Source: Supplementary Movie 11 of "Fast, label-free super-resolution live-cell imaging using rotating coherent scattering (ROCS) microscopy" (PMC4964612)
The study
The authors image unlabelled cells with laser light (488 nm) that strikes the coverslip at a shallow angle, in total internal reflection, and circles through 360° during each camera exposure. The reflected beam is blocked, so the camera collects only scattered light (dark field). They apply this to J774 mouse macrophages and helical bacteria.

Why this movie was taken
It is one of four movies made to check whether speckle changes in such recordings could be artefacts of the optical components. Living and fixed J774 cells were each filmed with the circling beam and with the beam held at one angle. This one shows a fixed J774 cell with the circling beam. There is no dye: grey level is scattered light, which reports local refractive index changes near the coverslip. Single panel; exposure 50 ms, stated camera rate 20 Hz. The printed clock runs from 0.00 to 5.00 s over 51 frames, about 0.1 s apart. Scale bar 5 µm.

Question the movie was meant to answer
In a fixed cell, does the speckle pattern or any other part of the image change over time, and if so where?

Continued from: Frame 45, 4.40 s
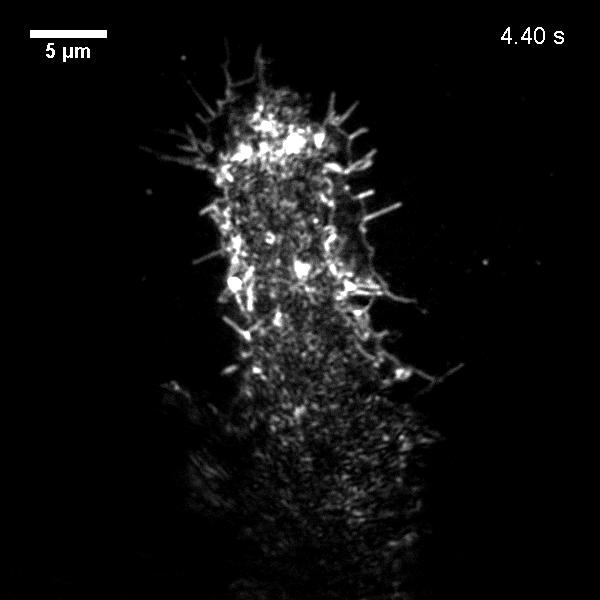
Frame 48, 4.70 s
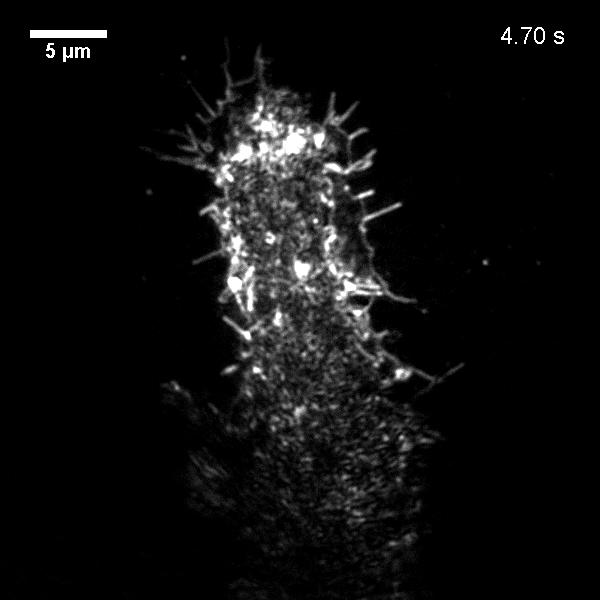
The fixed macrophage shows no directed change over these 0.3 s. The flank filopodia, the folded edge membrane with its dark gap and the vesicle-like scatterers all stay in register. Isolated particles on the bare glass keep their spacing from the cell too, so the cell is not sliding over its substrate.

A small grain just beyond the tip of the filopodium beside the dark gap stays in place but flickers. Its brightness varies by about 15%, roughly four times as much as that of a similarly bright particle on the glass, and its position wavers by some 20 nm. A faint trace links it to the filopodial tip. It is probably a bead-like tip or particle on a weakly scattering stretch of filopodium that is tethered yet not stuck to the glass, free to jiggle passively. A free particle would have diffused away. This is the best local sign so far of residual passive motion in the fixed cell.

Elsewhere, weak rear scatterers brighten together by about 5%, and at 4.60 s the scattering pattern shifts strongly across the whole cell. The mid-body ring and the threads behind the large scatterer stay at their sites.

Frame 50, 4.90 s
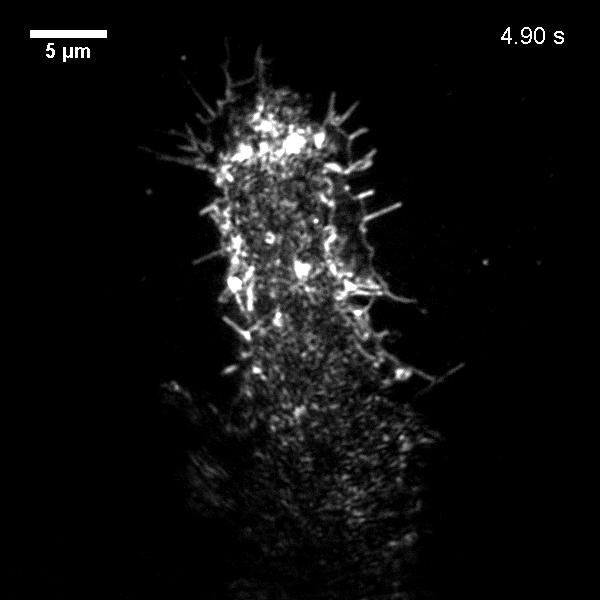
The fixed macrophage ends almost 5 s of observation with its framework where it began. Over these 0.2 s the flank filopodia, the folded edge membrane with its dark gap and the large mid-body scatterer do not move. A filopodial tip growing at 0.1 µm/s would by now have advanced about 0.5 µm, whereas the tips have shifted by no more than about 25 nm since the start, so protrusion at that rate is excluded.

The tiny loop in the fan, the brighter ring-shaped body and the mid-body ring all keep their outlines, as trapped, cross-linked structures should. Weak scatterers across the rear dim together by about 5%, while the front of the body is within about 1%.

Without ATP-driven work, what remains is detection noise plus small changes shared by large parts of the cell. That is the background any claim of cortical flow or transport in a living cell would have to exceed. Movement of one structure against its neighbours would do so.

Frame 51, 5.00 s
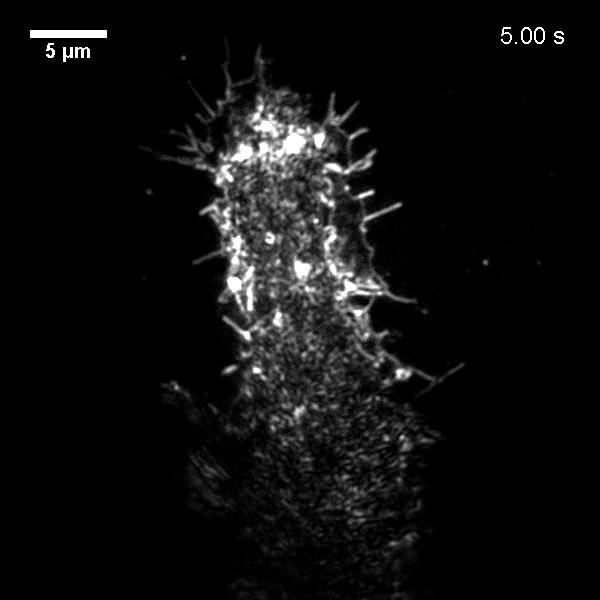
The fixed macrophage finishes the recording without any directed movement. In this last 0.1 s, the flank filopodia, the folded edge membrane with its dark gap, the inner arm at the V-shaped filopodial base and the large mid-body scatterer stay in register. Fine threads behind that scatterer are again at their usual sites, so they are probably fixed membrane folds or filaments. Weak scatterers across the rear brighten together by about 6% around the unmoved central spot.

Over 5 s, then, the cell's framework and its speckle pattern are both essentially static. What varies is mostly detection noise, a shared rise and fall of the rear's brightness, and brief pattern shifts across the whole cell. Only a few spots, chiefly the grain beyond the filopodial tip, flicker on their own and so suggest passive motion of loosely tethered material. Fixation also damps passive motion, so a living cell's flicker could exceed this background through thermal motion alone, and directed displacement would be stronger evidence of active transport.

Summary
In a living macrophage, actin assembly pushes filopodia outward, myosin and actin move the cortex, and motors carry vesicles. Each process shifts local refractive index and so scattered light. Fixation stopped this work here and preserved an adherent cell with branched filopodia, edge membrane spanning their bases and a dense cluster of scatterers behind the filopodial fan.

From 0.00 to 5.00 s that framework did not move. Filopodial tips stayed within about 25 nm, and no vesicle-like body travelled. The loop in the fan, the ring-shaped bodies, the inner arm and the threads in mid-body kept their outlines throughout. Three kinds of variation lay on top. Grain-by-grain flicker behaved like detection noise. The weakly scattering rear brightened and dimmed as a unit by about 6% (for example up at 0.10, 1.80 and 2.50 s, low near 1.40 and 3.50 s), while the front of the body varied by under 1%. The fine pattern also shifted abruptly across the whole cell at times, notably at 0.70, 1.30, 1.60 and 4.60 s. A few spots flickered on their own, chiefly a grain just beyond one filopodial tip.

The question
The movie answers this largely with no. The speckle pattern correlates at about 0.98 between frames 0.1 s apart and still at about 0.98 after 4.9 s. In the companion recording of a living cell under the same illumination, interior speckle falls from 0.83 to 0.26 over the same range. The optics therefore add no false movement of that size. The flicker here grows with brightness as photon noise does, scarcely carries over from one frame to the next, and at equal brightness is no greater in the rear than in the front; the rear only looks busier because it is dim. The shared changes in the rear and across the cell are real but small. The pattern shifts seize filopodia and interior together, so they are probably optical; the rear's pulsing could be optical or a nanometre tilt. The fixed-angle recording of a fixed cell is less steady, its pattern correlation falling from about 0.95 to 0.4 without comparable displacement, so single-angle speckle needs more caution.

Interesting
First, still filopodia do not report fixation. In the living companion cell the filopodial pattern also correlates at 0.95 after 4.9 s, and most adherent filopodia of living J774 cells look static by this method (PMC8975811). Adhesion to the glass may suffice to hold them. I am confident of the stillness, less of its cause; tracking tips on adhesive and passivated glass, living and fixed, would test it.

Second, the rear pulses in brightness over some 14 µm without its grains moving. If the rear is lifted off the glass, a slight change in beam angle would alter the light reaching it; alternatively the cross-linked cell, pinned at its front, rocks by nanometres. No bright glass-bound particle lies beside the rear to decide. Confidence in the pulsing is high, in either cause low. Beads fixed at known heights beside the cell, and interference reflection microscopy of the contact area, would separate them.

Third, the grain beyond the filopodial tip varies in brightness by about 15%, roughly four times as much as a similarly bright particle on the glass. It is probably tethered but not adherent. Formaldehyde alone can leave membrane proteins mobile, whereas added glutaraldehyde immobilises them (PMC5051640), though a thin process could also sway as a whole. Confidence is moderate; comparing the two fixatives, and filming the grain faster, would help.

